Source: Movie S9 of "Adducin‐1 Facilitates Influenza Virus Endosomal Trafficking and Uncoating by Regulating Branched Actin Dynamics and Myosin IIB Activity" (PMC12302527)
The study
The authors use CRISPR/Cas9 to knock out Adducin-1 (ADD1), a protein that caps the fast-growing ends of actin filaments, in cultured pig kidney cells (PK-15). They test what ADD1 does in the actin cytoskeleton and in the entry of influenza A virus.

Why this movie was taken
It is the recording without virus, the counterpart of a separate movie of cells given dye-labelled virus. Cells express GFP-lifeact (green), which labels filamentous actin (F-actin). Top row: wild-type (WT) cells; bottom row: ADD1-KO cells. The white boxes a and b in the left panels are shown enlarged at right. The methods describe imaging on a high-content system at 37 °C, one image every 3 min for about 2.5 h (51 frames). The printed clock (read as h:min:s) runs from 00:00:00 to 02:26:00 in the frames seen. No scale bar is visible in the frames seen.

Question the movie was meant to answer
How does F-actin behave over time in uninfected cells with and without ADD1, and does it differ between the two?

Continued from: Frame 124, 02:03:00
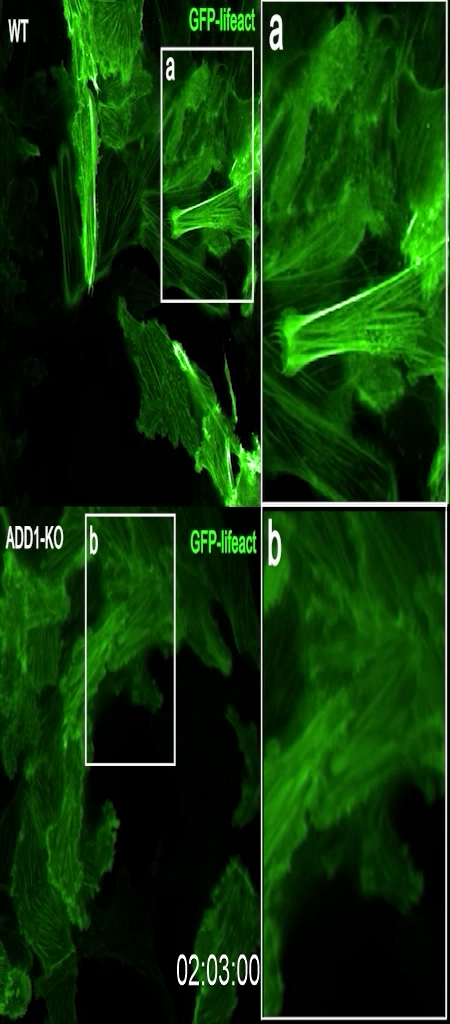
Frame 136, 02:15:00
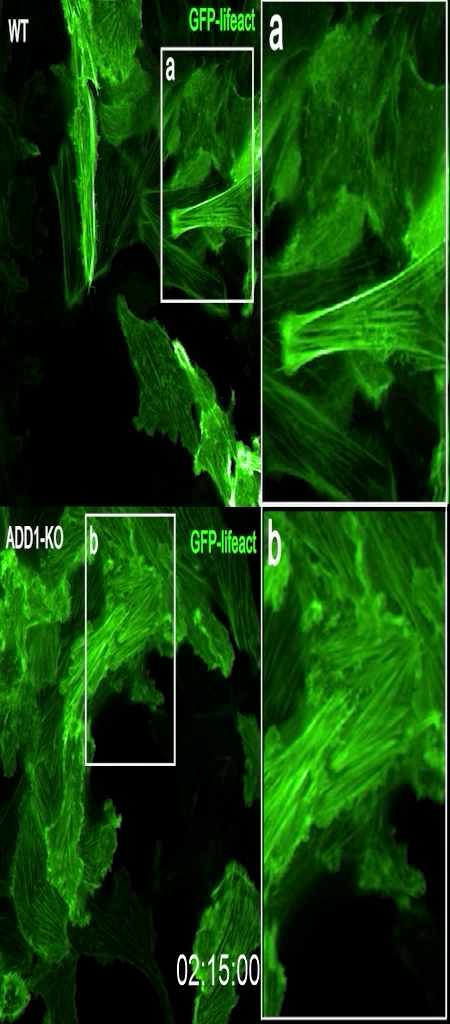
The WT cells around box a keep drawing back while the bundled cell holds its spiked tip. The upper marginal bundle loses a little of its 02:00 brightness but stays nearly straight, with its far end in the new, inward position, so there is no clear sign that the cell has relaxed it. The fibres beneath stay distinct and run past the mottled region, which supports an intact array. The actin-rich sheet at the far end loses its bright straight edge and starts to recede.

The small neighbour beneath goes on shrinking, its body pointed by 02:15. Above the array, the tongue left by the retracting neighbour shortens and a dark gap opens beside it, leaving a flat actin-rich remnant with a ragged margin. Beside the lower WT cells, a slender process disappears, probably also by retraction.

In ADD1-KO box b, stress fibres sharpen in place and still converge at the neighbouring contact, confirming that the dimming was not disassembly. A small patch high on the seam at 02:09 becomes a looped cluster by 02:15, and an adjacent KO cell develops a bright ridge from about 02:11. Ruffling therefore probably recurs beyond the boxed seam, although better focus exaggerates it. The lobe gains little ground.

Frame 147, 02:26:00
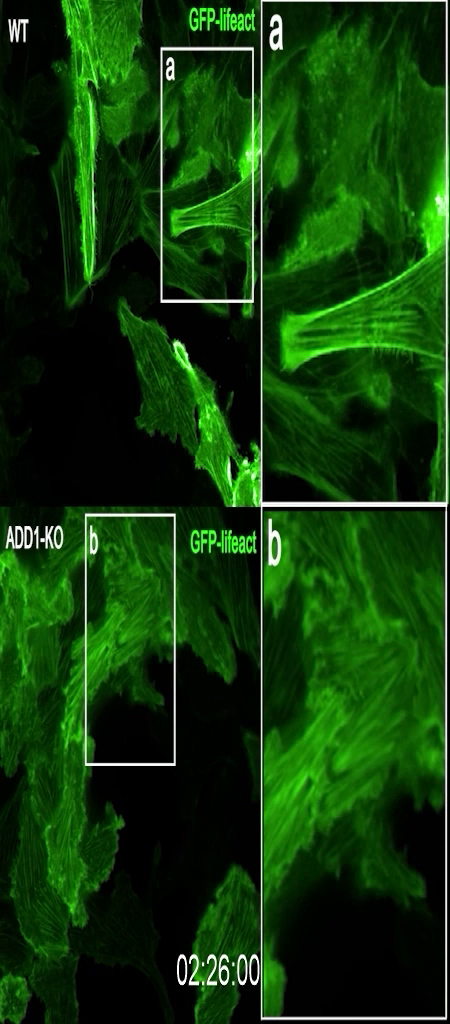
The boxed cells of both genotypes end the recording with their contractile arrays intact while actin at their surfaces and edges keeps turning over. In ADD1-KO box b, the looped cluster high on the seam loosens into irregular patches by 02:19 to 02:20. By 02:24 to 02:26 a new arched loop stands out above it. Because it emerges while the whole field dims and blurs, better focus cannot explain it, which strengthens the case for recurrent ruffling. In the adjacent KO cell, the actin ridge is concentrated nearer the tip by 02:20 to 02:22, then becomes indistinct as the field dims. The lobe gains no clear ground.

In WT box a, the marginal bundle dims by about a tenth while keeping its course, and the spiked tip holds. Around it the neighbours continue to withdraw: the one beneath dwindles to a small rounded remnant, the tongue above rounds up as the gap beside it widens, and the actin-rich sheet at the far end recedes. Fine spikes fringe the lower edge of the bundled cell where the neighbour has left, possibly retraction fibres or new filopodia.

ADD1 is therefore not essential for stress fibres, protrusion or ruffling here, although subtler differences in rate would need measurement across many cells.

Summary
These kidney cells hold a slowly changing contractile actin scaffold at the dish while actin at their surfaces and edges turns over within minutes. In WT box a, a corner of converging bundles pushes out as a blunt front between about 00:06 and 00:12, then slows and stalls by about 00:21. From about 00:45 its fibres converge on a lasting adhesive tip. An actin-rich sheet spreads over their far end from about 00:50 to 01:12, forms an open outline at 01:37, persists, and recedes after 02:05. By 01:43 the cell has a waist behind its tip. From about 01:54 neighbours below and above it retract and gaps open, while the bundles remain.

In ADD1-KO box b, aligned fibres persist throughout. A sheet advances steadily into open space from about 00:27 to 01:18, then stops lengthening while its front is repeatedly reshaped. From 00:44, loops that are probably ruffles form and break up along a seam between fibre arrays. Repeated field-wide dimming reflects focus or exposure, not F-actin loss.

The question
The movie answers this partly. Without virus, F-actin in both genotypes combines persistent stress fibres with mobile edges and surfaces, and neither network collapses. WT bundles are traceable at 00:46, 01:14, 01:37 and 02:26; KO fibres are clear at 00:46 and 01:37 and still discernible when blurred at 01:14 and 02:26. ADD1 is therefore not essential for stress fibres or protrusion here. Between frames of similar sharpness, local actin texture loses its resemblance to itself at the same pace in both fields (median correlation 0.91 WT and 0.90 KO after 9 min, 0.66 in both after 60 min). Cell outlines change more in WT: across the recording the actin-positive area overlaps its starting position by 0.69 in WT and 0.86 in KO. The steadier KO outline fits the authors' description of inhibited dynamics in KO cells, but it comes from one more crowded field, and KO surface loops and lobe are plainly active. Single fields, unequal crowding and lifeact expression, and unstable focus prevent a firm comparison of F-actin amount or turnover rate.

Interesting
1. Actin loops recur along one KO seam (00:44, 01:06, 01:29, 02:24). This could mark a persistent site of ruffling, perhaps macropinocytosis; in other cells, ring-shaped dorsal ruffles are actin waves that precede such uptake (PMC5481797). Recurrence is fairly certain; ruffle identity and dependence on ADD1 loss are not. Test with volumetric imaging, dextran uptake, Arp2/3 inhibition and ADD1 rescue, scoring matched WT contacts.

2. The WT cell's advancing corner becomes a lasting anchor with concave margins, and it holds while its neighbours retract after 01:54. Adhesions at the tip may mature under load while the free edges between anchors are pulled inward. The persistence is clear; the mechanism is moderately likely. Test with labelled paxillin, traction-force microscopy, laser cutting of the marginal bundle and myosin inhibition.

3. The KO lobe advances at a near-constant pace until about 01:18, by about a tenth of the box height after 00:38, then stops yet keeps remaking its teeth (01:29, 01:37). Adhesion or retrograde flow, rather than supply of barbed ends, may limit further advance. The stop is fairly certain; the cause is a guess. Test with edge kymographs, actin speckle imaging and altered substrate adhesiveness in both genotypes.

